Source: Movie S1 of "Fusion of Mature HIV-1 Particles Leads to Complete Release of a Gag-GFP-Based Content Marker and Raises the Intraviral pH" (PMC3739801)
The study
The authors image single HIV-1-based pseudovirus particles carrying fluorescent markers, to test whether a fluorescent protein freed inside the particle when the Gag polyprotein is cleaved is a reliable marker for virus-cell fusion. A second, pH-sensitive marker gives an independent readout of the particle interior.

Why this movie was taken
It follows particles bearing the HXB2 HIV-1 Env on living CV-1 cells (African green monkey kidney) expressing CD4 and CXCR4. Particles were bound in the cold, then warmed to 37°C. Green is YFP-Vpr, a core marker whose fluorescence is dimmer at acidic pH and brighter towards neutral and above; it is also used for tracking. Red is Gag-iCherry, the content marker, whose fluorescence depends little on pH. Overlap looks yellow-orange. The cells themselves are not labelled. It is a single merged panel; the caption says an arrowhead marks the particle of interest. The printed clock runs from about 0 to 19 min 19 s. Scale bar 3 µm.

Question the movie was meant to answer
Do the red and green signals of a single particle change over time on the cell, and if so, how and when relative to each other?

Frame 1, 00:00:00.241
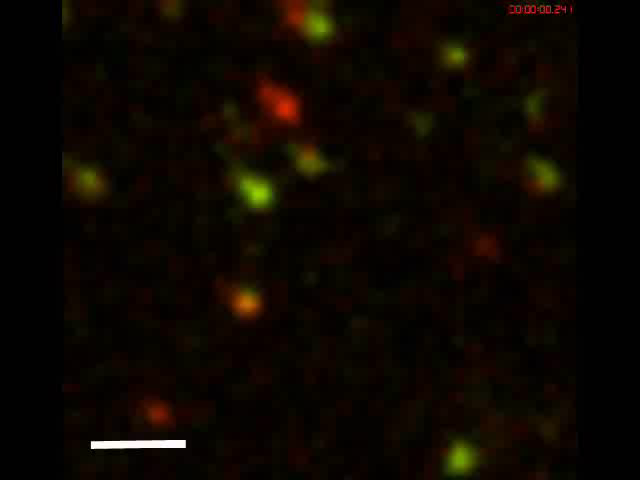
Single HIV-1 pseudoviruses sit on or in unlabelled CV-1 cells, at the start of a test of whether they will release their contents. HXB2 Env on the viral membrane binds CD4 and then CXCR4, and this drives Env to refold and merge the viral membrane with a cell membrane, at the surface or after endocytosis. Cold binding lets particles attach but holds back fusion and uptake; warming to 37°C lets both proceed. Inside, the viral protease cuts Gag during maturation and frees iCherry, which should escape through a fusion pore large enough to pass it, whereas YFP-Vpr should stay with the core. Loss of iCherry alone could therefore mean fusion, but also a damaged viral membrane. YFP-Vpr helps separate these, because its brightness follows the pH around the core.

At this moment the population is mixed. Some particles carry both markers, such as the one below the central YFP-rich particle, so they still hold iCherry. Others are mostly YFP-Vpr, and may have packaged little iCherry or lost it already. Those showing mostly iCherry probably incorporated little YFP-Vpr, or have an acidic interior that dims it. Slightly offset signals could be neighbouring particles or movement between exposures. One frame cannot show fusion; only a change within one tracked particle can.

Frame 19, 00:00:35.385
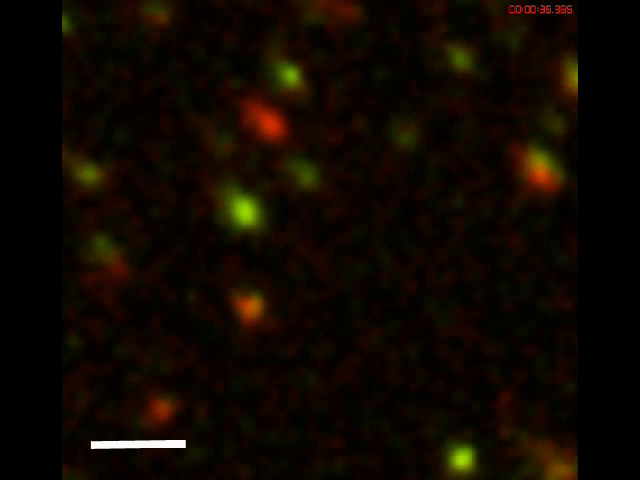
No particle shows a convincing fusion event in these 35 s; the change is transport. The central YFP-Vpr-rich particle and the iCherry-rich one near it move roughly 0.7 µm in the same direction, and their small neighbour follows more slowly. The dual-marked particle below them and the YFP-Vpr-rich one far from the group barely move, so this is not whole-field drift. The moving particles probably ride a shared patch of cell, such as membrane coupled to flowing cortical actin, or cytoplasm if already internalised.

The uppermost YFP-Vpr particle travels nearly 2 µm and parts from its iCherry-rich companion, showing that they were separate objects rather than one particle releasing content. A dual-marked particle on the opposite side appears richer in iCherry; since it cannot make more, an overlapping neighbour is likelier. The stationary dual-marked particle keeps both signals, so its content is still enclosed. YFP-Vpr varies only within flicker, giving no evidence of a pH shift.

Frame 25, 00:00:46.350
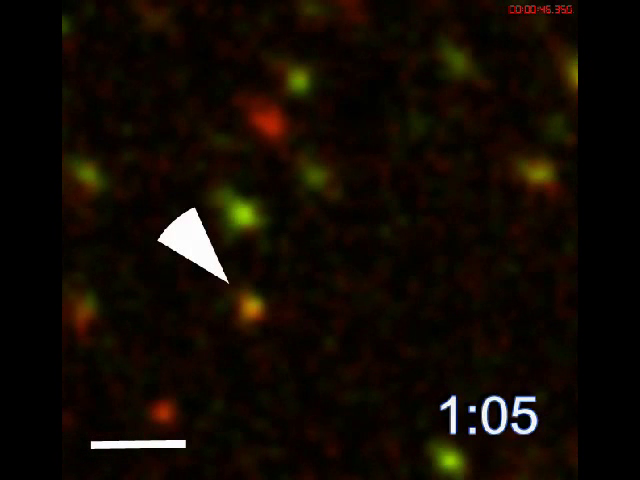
The arrowed particle, the nearly stationary dual-marked one, still encloses iCherry, and neither marker makes a step over these 10 s. Its balance leans slightly toward YFP-Vpr, but by no more than its ordinary frame-to-frame scatter, so it signals neither an opening pore nor a rise in pH around the core. A pore wide enough to empty it should remove iCherry and keep it away. The 1:05 label does not match the clock, so I would not read it as the time of an event.

The dual-marked particle on the opposite side loses much of its extra iCherry signal while its YFP-Vpr stays level. A smeared iCherry particle had moved in beside it just before the gain, so that neighbour moving off explains both changes better than content loss. A faint mixed-signal particle is gone from its place and a similar one appears about 2 µm away; if they are the same, it is probably being carried rapidly, perhaps within an endosome.

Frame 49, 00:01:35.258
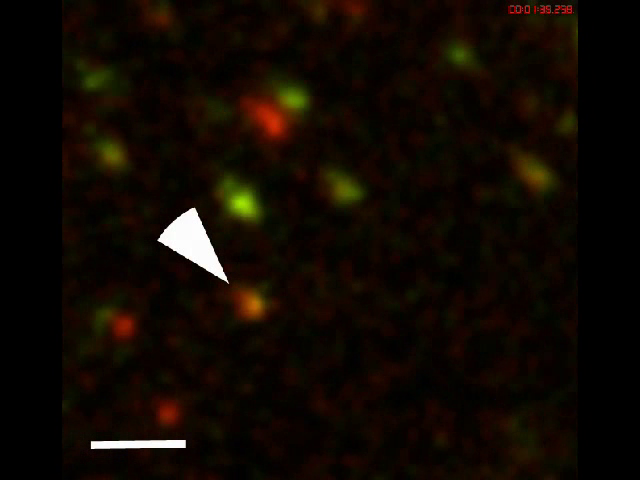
The arrowed particle still encloses its iCherry beside its YFP-Vpr, with no change in balance beyond flicker. A fusion pore wide enough to release iCherry should cause a lasting loss, because the content dilutes into the cytosol. The particle also stays in place, so it is probably still tethered to the cell. The clock does pass 1:05 while that label is displayed, so it may mark a time the authors chose, but I see no lasting change then.

The dual-marked particle on the opposite side is back by about 0:55 to the modest iCherry it carried in the first half minute, with YFP-Vpr level throughout. A passing neighbour has therefore left, and the particle itself has lost nothing.

A bright YFP-Vpr-rich particle comes in from outside the view about 5 µm to the side of the arrowed one, moves about 2 µm within seconds, then vanishes. Since fusion should leave YFP-Vpr with the core at first, it more likely left the focal plane, whether loosely attached or carried in an endosome. The central particle's small neighbour moves about 1 µm away, so the two now move independently.

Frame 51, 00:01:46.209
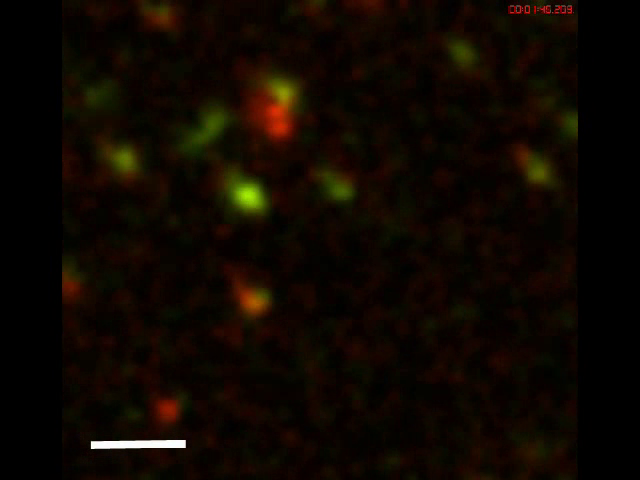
The arrowed particle still keeps iCherry and YFP-Vpr together and moves only about 0.1 to 0.2 µm, so its viral membrane has probably not opened a pore wide enough to empty it. Its iCherry now trails slightly to one side of the YFP-Vpr, but other dual-marked particles show the same skew in the same direction, so this is optics or channel registration rather than escaping content.

Transport remains the main activity. The iCherry-rich particle with a faint YFP-Vpr companion, which lay several micrometres to the side of the arrowed one, is gone from its place, and an iCherry-rich signal lies about 2 µm away at the limit of the view. If they are the same it is moving fast, perhaps on an endosome or loosely attached, but whether its two signals share one carrier cannot be judged there. A stretched YFP-Vpr signal appears beside the central particle, probably a particle moving during the exposure. The central YFP-Vpr-rich particle barely shifts.

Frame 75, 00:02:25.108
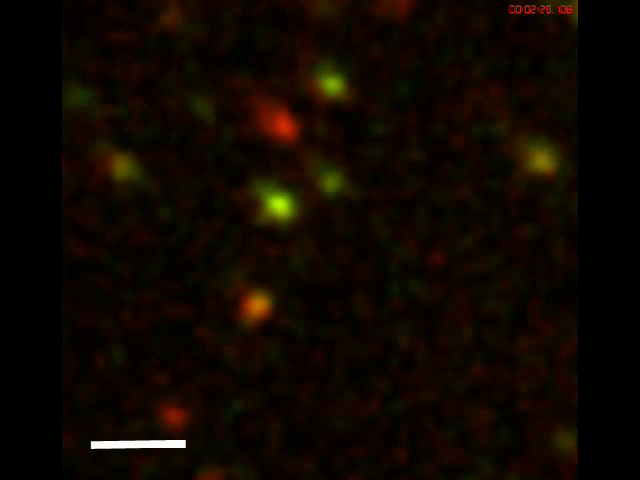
The arrowed particle has still not emptied. iCherry stays with YFP-Vpr while the particle shifts only about 0.1 to 0.2 µm, and neither marker changes beyond flicker, so neither content loss nor a pH change is evident.

The uppermost YFP-Vpr-rich particle, touching the iCherry-rich one beyond the central particle, shifts around it, then appears about 2 µm away on its other side between roughly 2:00 and 2:10. If this is the same YFP-Vpr particle throughout, these are two particles in contact rather than one carrying both markers. The central YFP-Vpr-rich particle advances about 1 µm, mostly after 2:00, while the iCherry-rich one hardly moves, so they no longer behave like passengers on one patch of cell. Its slow, steady course suggests actin flow or slow endosomal transport.

An iCherry-rich signal with smeared YFP-Vpr appears briefly beyond the arrowed particle and leaves within about 15 s. A fast, loosely attached particle caught at different positions in each exposure could explain the offset without content release.

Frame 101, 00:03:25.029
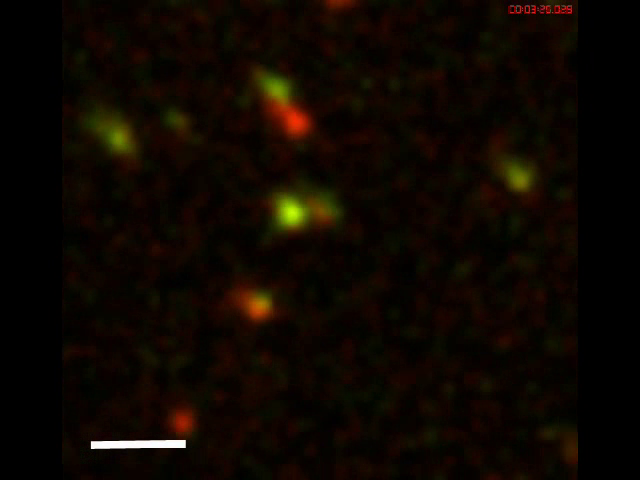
The arrowed particle has still not released its content: iCherry stays with YFP-Vpr at almost the same place throughout, and their shifting balance stays within flicker. This fits a particle bound to the cell, or confined in a compartment, whose membrane has not opened widely enough to empty it; immature particles with uncut Gag would also hold iCherry. YFP-Vpr gives no sign of a lasting pH change.

Transport continues around it. The uppermost YFP-Vpr-rich particle returns about 1.7 µm and meets the iCherry-rich one, mostly after 2:50. Their centres remain over 1 µm apart, so these are two particles meeting, not one exchanging or losing markers. The central particle's neighbour moves about 2 µm away, then turns back and stops beside it; the reversal argues against steady actin flow and suggests a tether or bidirectional motor transport, probably of an endosome. The neighbour's iCherry looks clearer late on, but a particle cannot gain content, so overlap or noise is likelier.

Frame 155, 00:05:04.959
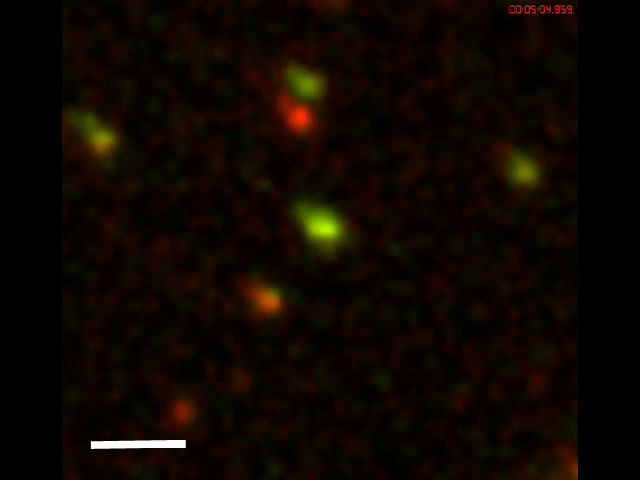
The arrowed particle still holds its iCherry together with YFP-Vpr five minutes into the movie, so no pore wide enough to empty it has opened. Its 0.3 to 0.4 µm shift is partly shared by distant particles, suggesting cell or stage drift rather than transport. The balance of its markers flickers without a lasting step.

The clearest activity is in the central pair. The neighbour swings around the YFP-Vpr-rich particle to its opposite side by about 3:54, then alternately merges with it and separates, while the central particle moves about 1 µm. This fits two particles confined together, perhaps in one endosome or on a small membrane patch, although chance proximity remains possible. The neighbour's iCherry fades by 3:35, but overlap with its bright partner makes content release hard to judge.

The uppermost YFP-Vpr-rich particle repeatedly approaches and retreats from the iCherry-rich one, suggesting a loose tether or local confinement. The faint mixed-signal particle fades from view; leaving focus is likelier than fusion, which should spare YFP-Vpr.

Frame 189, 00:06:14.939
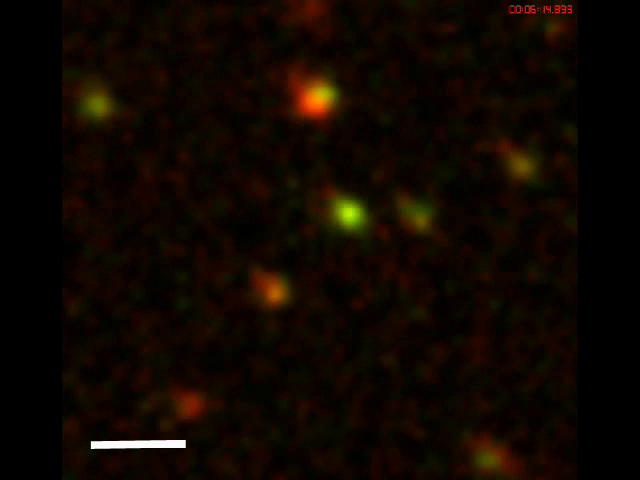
The arrowed particle still has not opened widely enough to empty: iCherry and YFP-Vpr stay together beyond six minutes, their balance only flickers, and much of its roughly 0.4 µm shift is shared by other slow particles, so is probably cell or stage drift.

The central pair comes apart. The neighbour emerges from its bright partner by about 5:19, hovers 1 to 1.5 µm away, then jumps to about 2.5 µm between 5:49 and 5:59. These two particles are therefore not locked in one small endosome; separate carriers or loosely tethered surface particles fit better. Once clear, the neighbour again shows iCherry with its YFP-Vpr, so its apparent earlier fading was probably masking by its partner rather than content release.

The iCherry-rich particle smears at 5:59, then is compact with YFP-Vpr overlapping it at 6:14, while the uppermost YFP-Vpr particle has left its former place. The two have probably converged, though a pH-driven rise in YFP-Vpr cannot be excluded from one frame.

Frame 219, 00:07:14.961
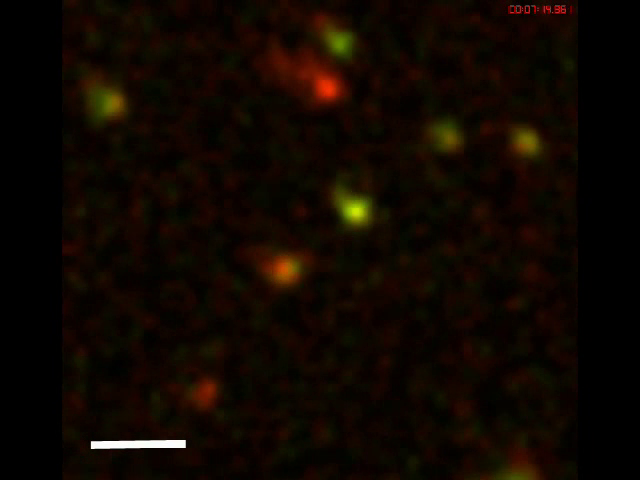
The arrowed particle still keeps iCherry with YFP-Vpr past seven minutes, so it has not opened a pore wide enough to empty. It moves about 0.7 µm, but several distant particles move 0.6 to 0.8 µm in roughly the same direction, so most of this is cell or stage drift. The balance of its markers only flickers.

The uppermost YFP-Vpr particle overlaps the iCherry-rich one until about 6:54, then is clear of it by 7:04 and about 1.5 µm away now. The iCherry-rich particle is left with almost no YFP-Vpr, which confirms a temporary meeting of two particles and removes the pH-rise alternative from my last note. The faint iCherry smear beside it now is more likely motion or an out-of-focus neighbour than released content, which should spread too thinly to see.

The former neighbour of the central particle creeps about 2.6 µm away, roughly 2 µm beyond drift. This slow, directed path could reflect actin flow or a slowly moving endosome; its YFP-Vpr shows no lasting step.

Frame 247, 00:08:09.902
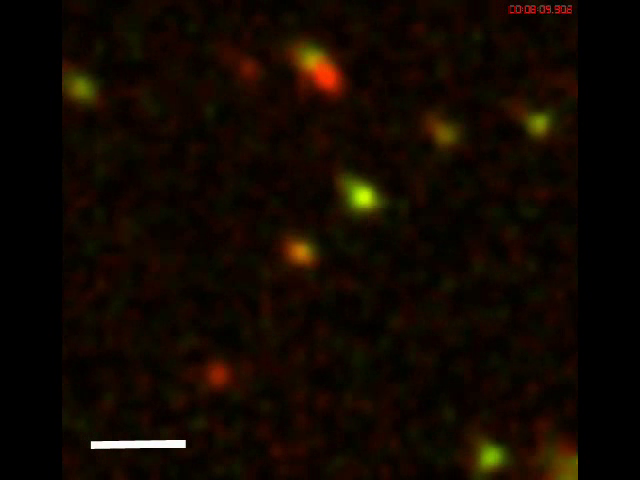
The arrowed particle still encloses iCherry with YFP-Vpr past eight minutes, and their balance stays where it has been since the start, with only flicker. A pore that empties the particle should leave YFP-Vpr almost alone, so it has not fused fully. The particle moves about 0.75 µm, matched almost exactly by the iCherry-only particle several micrometres away. The particle beyond the opposite flank moves about 1 µm a different way, so the motion is not simple stage drift. A slowly deforming cell probably carries some particles along, which may also apply to some motion I earlier called drift.

The uppermost YFP-Vpr particle rejoins the iCherry-rich one by 7:39, then switches sides repeatedly while staying within about 1 µm, again suggesting a loose tether or shared confinement. The faint iCherry smear beside them resolves into a separate object roughly 2 µm or more away, supporting an out-of-focus neighbour rather than escaping content.

A bright YFP-Vpr-rich particle appears between 7:49 and 7:59 and then nearly stops. Arrival or entry into focus is likelier than sudden neutralisation of an acidic particle, since no dim precursor is visible there.

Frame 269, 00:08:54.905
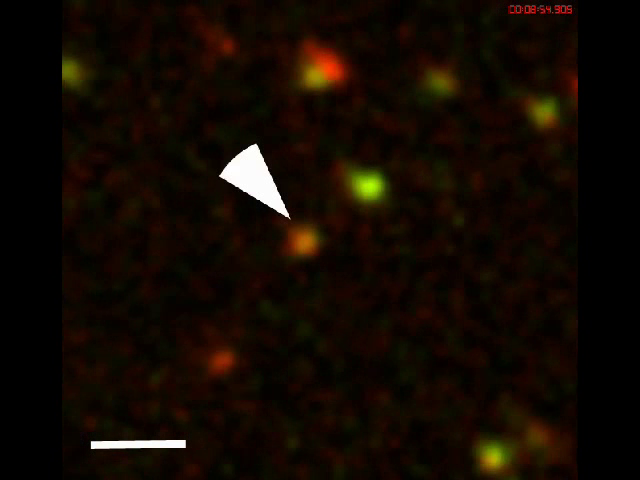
The arrowed particle still keeps iCherry with YFP-Vpr near nine minutes, so no pore wide enough to empty it has opened. The balance of its markers flickers from frame to frame without a trend, giving no sign of acidification or neutralisation around the core. The arrowhead returns here, perhaps because something follows. The particle's roughly 0.35 µm shift is shared by the central YFP-Vpr-rich and iCherry-only particles, as expected on one slowly moving patch of cell. The dual-marked particle beyond the central one advances about 1.6 µm in uneven steps, so it probably has its own transport.

The uppermost YFP-Vpr particle crosses from one side of the iCherry-rich particle to the other by 8:39, is nearly clear at 8:44, then returns to the near side, supporting a loose tether or shared confinement. The bright particle that arrived near 7:50 now shows iCherry at its centre; since content cannot be gained, a neighbour's overlap or dimmer YFP-Vpr is likelier.

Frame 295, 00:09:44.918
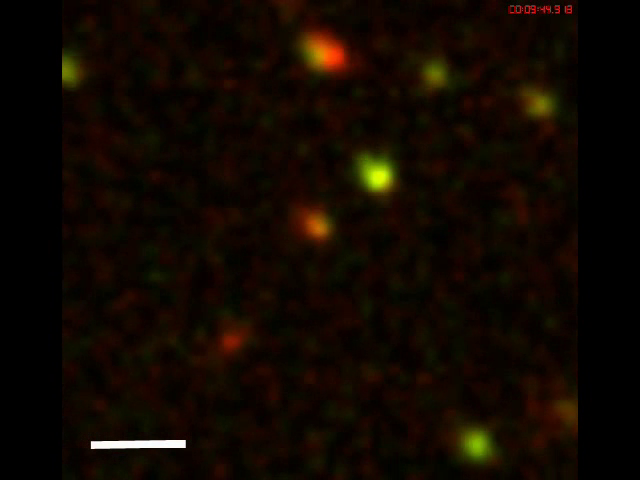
The arrowed particle still encloses its content at 9:44. It averages only a few per cent richer in iCherry over these 50 s, its YFP-Vpr is not measurably weaker, and an excursion this small arises from its ordinary frame-to-frame scatter. The core therefore shows no acidification: even a 30% fall in YFP-Vpr held for 50 s would stand out from the flicker. Fusion should do the opposite of acidification: empty iCherry and, if the core moves to neutral pH, brighten YFP-Vpr.

The arrowed, central and iCherry-only particles move 0.5 to 0.8 µm in a similar direction, again like passengers on one patch of cell.

The particle that had gained central iCherry at 8:54 is YFP-Vpr-rich again by 9:09 as its smeared neighbour moves away, so overlap explains it better than content release. The uppermost YFP-Vpr particle has crossed the iCherry-rich one by 8:59 and stays beside it, consistent with a tether.

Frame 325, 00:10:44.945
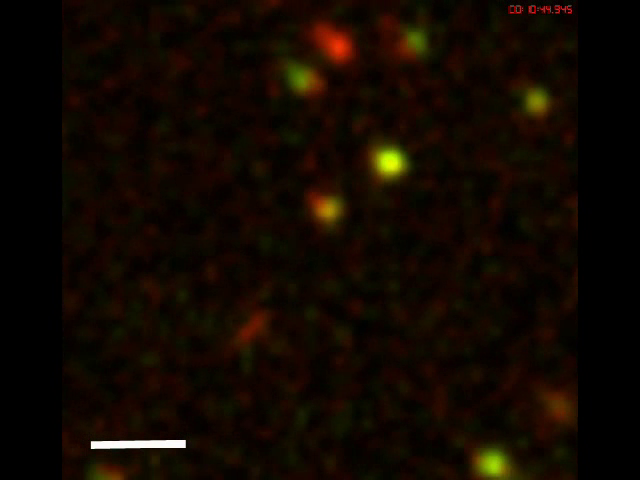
The arrowed particle has not emptied: iCherry is plainly present with YFP-Vpr at 10:44. It drifts slightly toward YFP-Vpr after 10:14, but within the scatter the two markers have shown since the start, so neither iCherry escape nor core neutralisation has begun. A change would need to persist to count as fusion.

The arrowed, central and iCherry-only particles again advance 0.6 to 0.9 µm together, while the YFP-Vpr-rich particle on the opposite flank moves a different way, as expected from local cell movement.

The uppermost YFP-Vpr particle overlaps its iCherry-rich partner at 9:54 to 10:04, separates by 10:14 and is about 1.5 µm away at the end. The partner retains strong iCherry, so this is parting, not content release; any tether must be long or loose.

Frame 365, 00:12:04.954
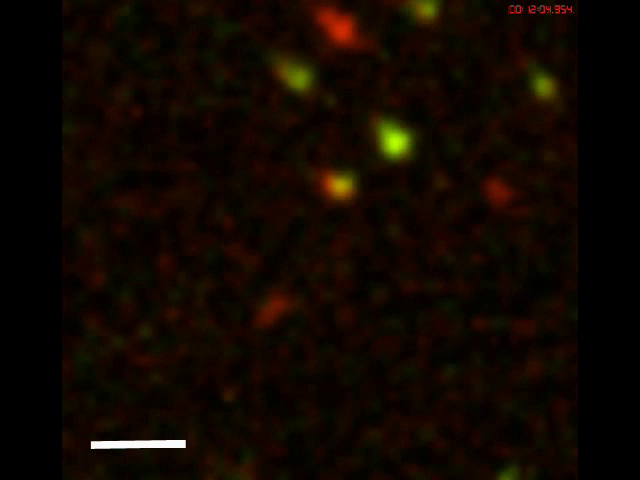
The arrowed particle still holds its iCherry past twelve minutes, so it has not emptied. Its balance leans a little toward YFP-Vpr between about 11:30 and 12:04, a shift that scatter alone can produce. The central particle also leans about a tenth further toward YFP-Vpr after 11:39; since its YFP-Vpr does not brighten, focus or a weaker iCherry signal is likelier than fusion or neutralisation.

The arrowed, central and iCherry-only particles advance 0.7 to 0.9 µm together, again as if carried by one moving part of the cell. The uppermost YFP-Vpr particle touches its iCherry-rich partner at 10:59, then separates to about 2 µm, further weakening the tether idea. On the partner's other side, a YFP-Vpr particle drifts back, then travels about 2 µm the other way after 11:24, suggesting independent, perhaps endosomal, transport. A faint iCherry particle appears by 11:24, moves inward and slows; it probably arrived from outside the view or focal plane.

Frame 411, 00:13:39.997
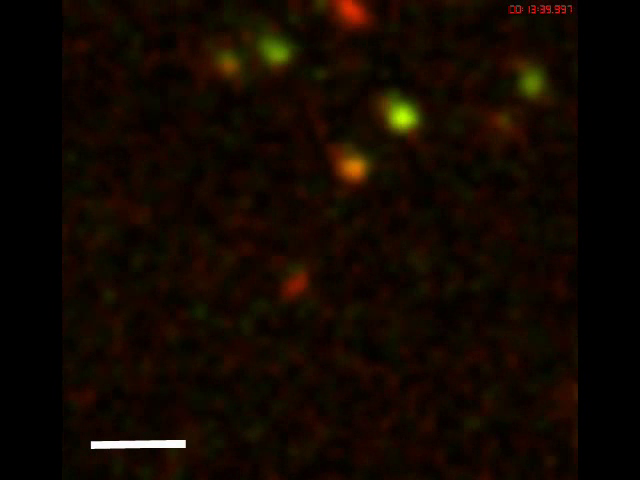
The arrowed particle remains unemptied at 13:40: its iCherry stays with YFP-Vpr in the same proportion as in the first minutes, so there is no sign of fusion or of acidification around the core. YFP-Vpr this steady fits a particle whose surroundings have not changed pH, whether at the cell surface or in a compartment that has not acidified. The arrowed, central and iCherry-only particles advance together by 0.8 to 1.0 µm, again suggesting one moving part of the cell.

The faint iCherry particle that had slowed beyond the central one now travels nearly 3 µm in 30 s and meets a YFP-Vpr-rich particle by 12:34. They overlap, then a faint mixed signal lies about 1.5 µm away, leaving YFP-Vpr almost alone. Seen from mid-encounter, that parting would mimic content release.

A mixed-signal particle enters from outside the view by 12:19, if it is one object, and wanders in steps of 1 to 3 µm. It is probably loosely attached or endosomal, with its markers offset by movement between exposures.

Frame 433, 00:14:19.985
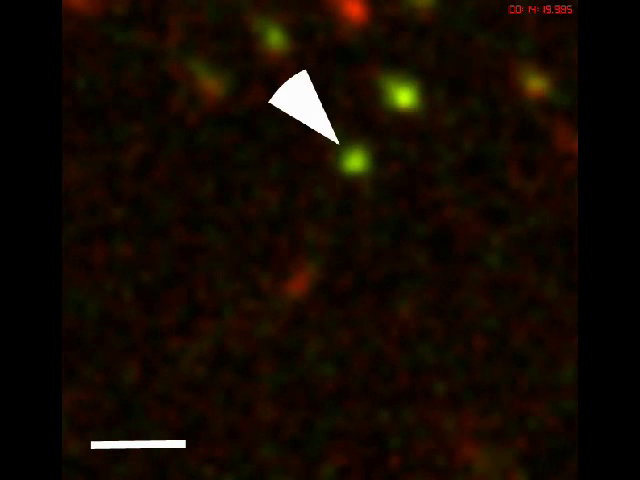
The arrowed particle now empties in a way that strongly suggests viral fusion. Its iCherry is fully present at 14:05 and down to background at 14:10, one 5 s step later, while YFP-Vpr stays compact in nearly the same place; the loss holds through 14:19. The iCherry-only particle remains visible and no iCherry object moves away, so neither a failing iCherry channel nor a departing neighbour explains it. A pore probably opened wide enough for free iCherry to diffuse into the cytosol within seconds, too dilute to see. Such complete loss implies that protease had already freed most of the iCherry, so this was not an immature particle.

YFP-Vpr rises in the same step, to about two and a half times its earlier brightness, and peaks one frame later before settling slightly lower. This fits a core passing from a mildly acidic viral interior to cytosolic pH, as proposed for other fusing particles [PMC4625717]. The two changes share one 5 s step, so their order is unresolved. Membrane rupture in neutral medium could look similar, whereas rupture in an acidic endosome should not brighten YFP-Vpr. The site of fusion, surface or endosome, remains unknown.

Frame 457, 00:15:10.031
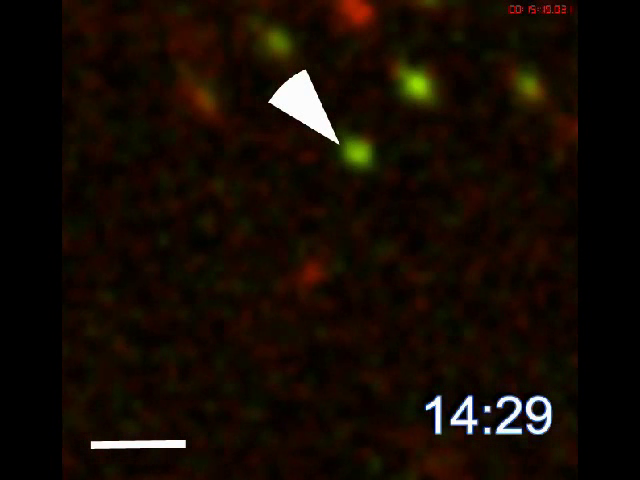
The arrowed particle stays emptied, which strengthens the case for fusion. No iCherry returns in the 50 s to 15:10, a minute after the loss, whereas before release its iCherry never fell near background; the iCherry-only particle remains visible throughout. The freed iCherry has probably mixed irreversibly with the cytosol. The 14:29 label matches the clock when it appears, but the particle had already emptied by 14:10, so it does not mark the onset.

YFP-Vpr stays compact and bright, with only flicker, so most of it remains with the core. After its brief peak it holds a steady level, consistent with the core's surroundings having settled near neutral pH. Membrane rupture in neutral medium still cannot be excluded.

The core advances only about 0.3 µm, roughly along the path of the central and iCherry-only particles, which move about 0.4 to 0.55 µm. It therefore probably remains held near the fusion site; its smaller step is too close to positional jitter to show that it has uncoupled from them.

